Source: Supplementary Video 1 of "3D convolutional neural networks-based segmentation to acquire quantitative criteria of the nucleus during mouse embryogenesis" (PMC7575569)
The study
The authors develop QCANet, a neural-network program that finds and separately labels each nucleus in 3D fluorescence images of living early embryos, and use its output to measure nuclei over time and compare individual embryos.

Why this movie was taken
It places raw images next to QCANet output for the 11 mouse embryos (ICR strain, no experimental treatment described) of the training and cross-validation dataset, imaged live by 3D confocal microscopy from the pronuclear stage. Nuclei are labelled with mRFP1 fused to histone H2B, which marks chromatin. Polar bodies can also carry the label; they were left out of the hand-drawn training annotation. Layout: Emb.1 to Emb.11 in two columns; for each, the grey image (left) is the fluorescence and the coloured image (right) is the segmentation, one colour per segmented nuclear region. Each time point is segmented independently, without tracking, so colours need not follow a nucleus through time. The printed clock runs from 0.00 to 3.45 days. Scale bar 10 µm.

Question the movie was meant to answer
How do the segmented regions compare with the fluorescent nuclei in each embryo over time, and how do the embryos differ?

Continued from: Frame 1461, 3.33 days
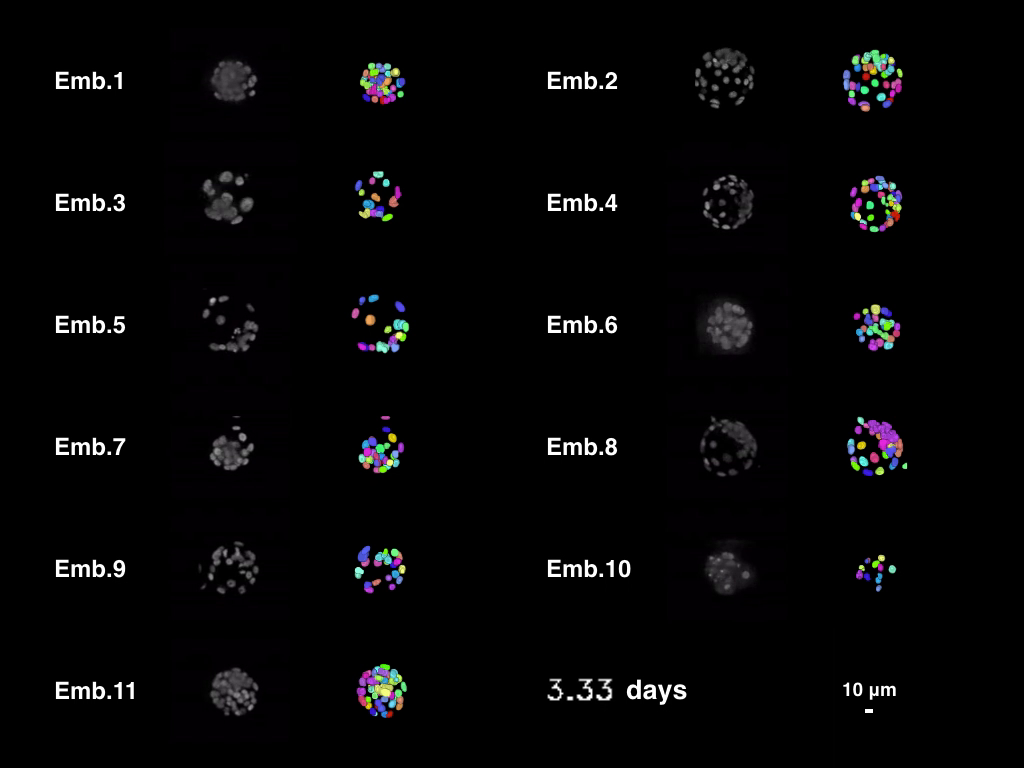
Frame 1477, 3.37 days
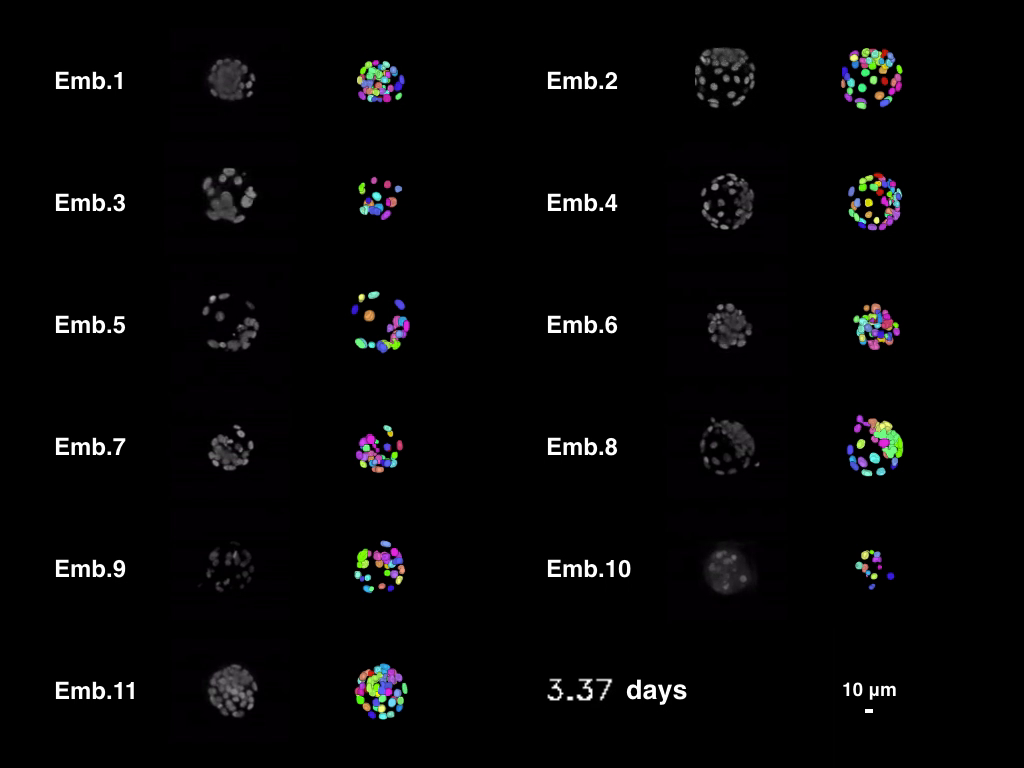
The established blastocysts hold their cavities, and new ones are probably opening. In Emb.7 nuclei part, leaving a sparse gap between a dense cluster and a short arc opposite. That is the arrangement expected when fluid collects off-centre in a sealed epithelium. Its outlying nuclei remain, although the thin body at the field edge is gone by 3.36, so stretched outer cells are likelier than extrusion. In Emb.1, two or three flattened nuclei stand away from the crowded mass by about 3.35, and Emb.11 keeps widening. Emb.2, 4, 5 and 8 stay expanded, so fluid pumping is probably keeping pace with leakage. Emb.8's outlying nuclei persist, and the labels on its crowded side merge differently from moment to moment.

Emb.9's mitotic wave continues, with bright bars in the crowded side and, at 3.35–3.37, in the shell, while its cavity stays open.

Emb.3 now shows its widest sparse region, with oval nuclei around the margin, and by 3.37 an outer nucleus beside a very large one turns bright and irregular, probably condensing for mitosis.

Emb.6 stays contracted as a filled ball; its haze clears, returns and clears again without a lasting rise in nuclei, so display scaling is likelier than repeated mitoses. Emb.10 stays near ten regions with no clear division.

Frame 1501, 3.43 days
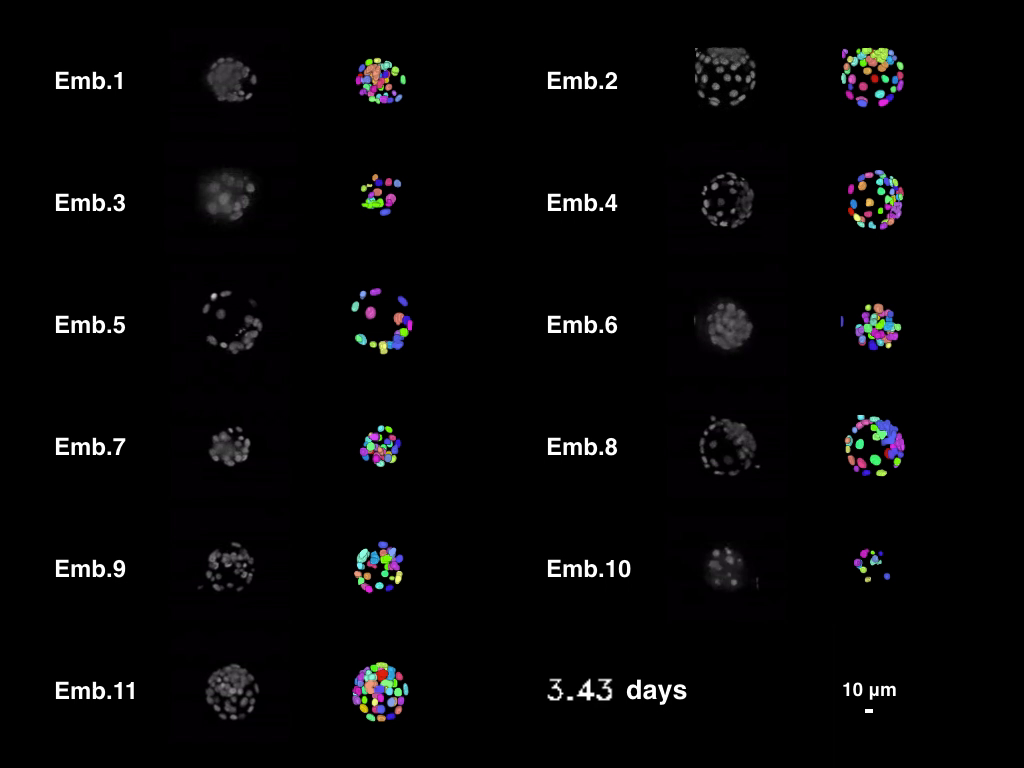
Cavity formation has now reached two more embryos. In Emb.1, flattened nuclei stand clear of the dense cluster across a crescent-shaped space that persists and widens through this hour, as expected if fluid is collecting off-centre. Emb.11's nuclei spread into a growing ring with one dense pole, so it has probably reopened its cavity after the earlier collapse.

Emb.3 goes the other way. Its condensed outer nucleus lengthens into a bar, and at about 3.40–3.42 days the embryo narrows by about a seventh and its sparse region closes. A small cavity has probably collapsed close to a mitosis, as Emb.2's did. In Emb.7 an outlying cell condenses near 3.39 and gives two small nuclei by 3.42, so it was alive and dividing rather than cast off. The arc then draws in toward the ball and the gap shrinks, perhaps another leak around a dividing cell.

Emb.9's sixth cleavage continues: small paired bright nuclei appear on its crowded side, while its cavity remains. Emb.2, 4, 5 and 8 stay expanded. In Emb.5, tiny bright spots line the cavity side of the crowded nuclei throughout without becoming daughter nuclei. They are probably fragmented chromatin from a dying cell, since cell death is known in the blastocyst's inner cell mass.

Emb.6 stays compact, and Emb.10 remains near ten regions.

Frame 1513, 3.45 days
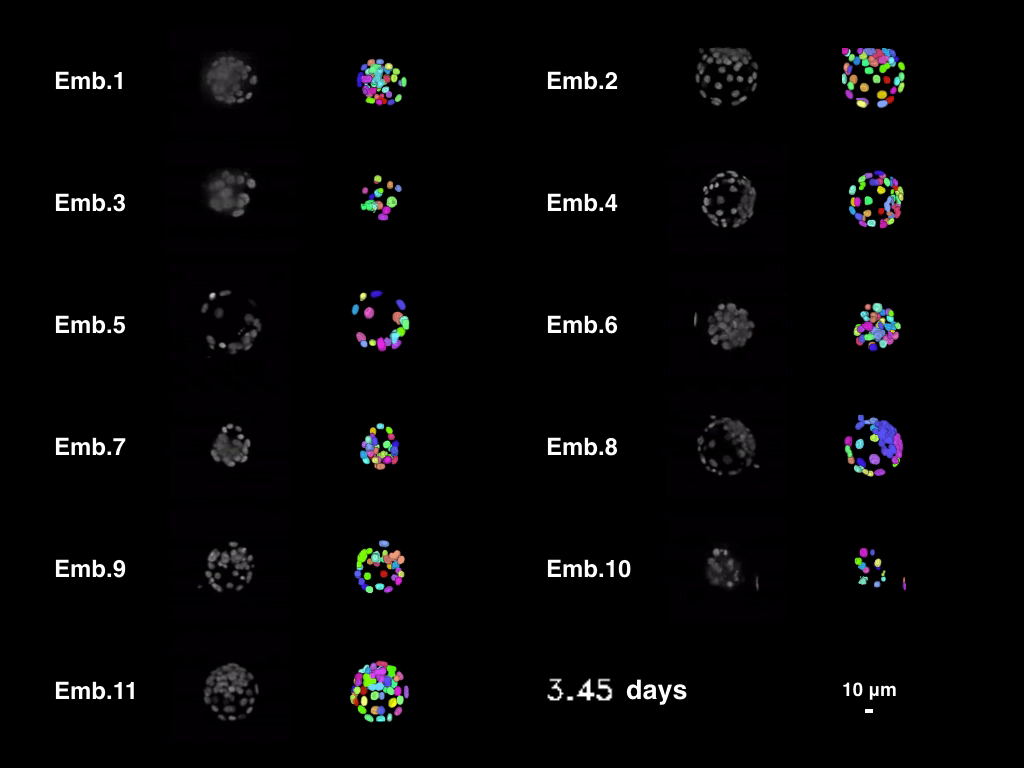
The embryos finish the movie at very different stages, with little change over this half hour. Emb.2, 4, 5, 8 and 9 hold their cavities, so fluid pumping is probably keeping pace with leakage. Emb.11 joins them, its outer nuclei widely spaced in an enlarging shell opposite a dense pole. Emb.1's crescent persists although haze makes it less distinct, so it probably has a small, early cavity. Emb.7 keeps a short arc of nuclei beside a small gap. Emb.6 is a filled ball and Emb.3 stays drawn in, each after a probable collapse. Emb.3 and Emb.10 still have few regions, consistent with slow or partly stalled cleavage.

In Emb.4, a bright, elongated nucleus in the outer layer is followed by small bright spots, perhaps one trophectoderm cell dividing as the shell expands. Emb.5's bright fragments persist without forming nuclei, which supports cell death.

Emb.8's crowded nuclei, probably including inner cell mass, merge almost into one label, hiding many cells. Thin bodies at the edge of the field beside Emb.6 and Emb.10 are labelled intermittently; they are probably not these embryos' nuclei and briefly inflate counts.

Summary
Each embryo divides without growing, so its genome is shared among more, smaller nuclei, which H2B-mRFP1 reports through their chromatin. Most began with two pronuclei at 0.00 days; Emb.10, divided by 0.26, first gave one region. The first cleavage finished by 0.46 days. A long two-cell interphase followed, probably including genome activation as known in mouse, before the second cleavage at about 1.2–1.5 days. Later cycles took roughly 9–13 hours in most embryos and longer in Emb.3: the third cleavage ran from about 1.64 to 2.2 days, the fourth from 2.05 to 2.75 and the fifth from about 2.55 days, led by Emb.8. Embryos and sister blastomeres kept separate clocks. From about 2.86 days, nuclei in several embryos spread into shells, probably as the outer epithelium pumped fluid into a blastocoel, and several shells later contracted. By 3.45 days, Emb.2, 4, 5, 8, 9 and 11 looked like blastocysts and Emb.1 an early one; Emb.7 had a small gap, Emb.3 and Emb.6 had probably collapsed, and Emb.10 had few regions and no clear cavity.

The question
The regions follow the nuclei closely, but the two panels of an embryo are offset in time throughout. The regions run ahead by about an hour in Emb.3, 40–50 minutes in Emb.9 and 11, and 10–30 minutes in Emb.5 to 8; they trail by about 10–30 minutes in Emb.1, 2, 4 and 10. Once this is allowed for, they match interphase nuclei and many mitotic plates, as in Emb.9 at 2.40–2.51 days. Remaining faults are brief omissions, such as Emb.8's two large nuclei at 1.64; shared labels where nuclei crowd, as in Emb.8 at 3.21 and 3.45; and extra objects, such as Emb.10's polar body and late edge bodies. Embryos clearly differ in division timing, synchrony, nuclear number and cavity formation, as 2.75 and 3.45 show. Without ground truth, and with overlapping views, accuracy and exact counts cannot be judged.

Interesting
Emb.2's shell narrowed by about a fifth at 3.10–3.13 days, just after a shell cell divided, and reopened by about 3.17. Emb.11 and Emb.3 contracted about as abruptly near mitoses, and Emb.8 more mildly; Emb.6 also contracted at about 3.32. Dividing outer cells may break the epithelial seal, which then recovers. The contractions are measured; the leak and its cause are inferred, and Emb.4 and Emb.9 divided without visible collapse. Membrane and tight-junction reporters with a fluid tracer would test this.

Emb.10 divided first, with chromatin trailing between its daughters, and waited about 28 hours before its second division. One four-cell blastomere then stayed undivided for about 31 hours and broke into unequal pieces at 2.75–2.78 days. Early chromosome errors are a plausible cause; in other mouse work, segregation errors that form micronuclei lower the rate of reaching blastocyst (PMC6972754). The delays are fairly certain, the cause is not. Single-cell sequencing would help.

Emb.3 began with a third segmented body beside its pronuclei, distinct from a fainter outlying spot, and then divided slowly, one blastomere after another. It could be polyploid, but at the eight-nucleus stage its nuclei were no larger than those of Emb.5 and Emb.6, so its large late nuclei may only reflect fewer divisions. It still opened a probable cavity at 3.25–3.40 days. Confidence is low; chromosome counting would test it.

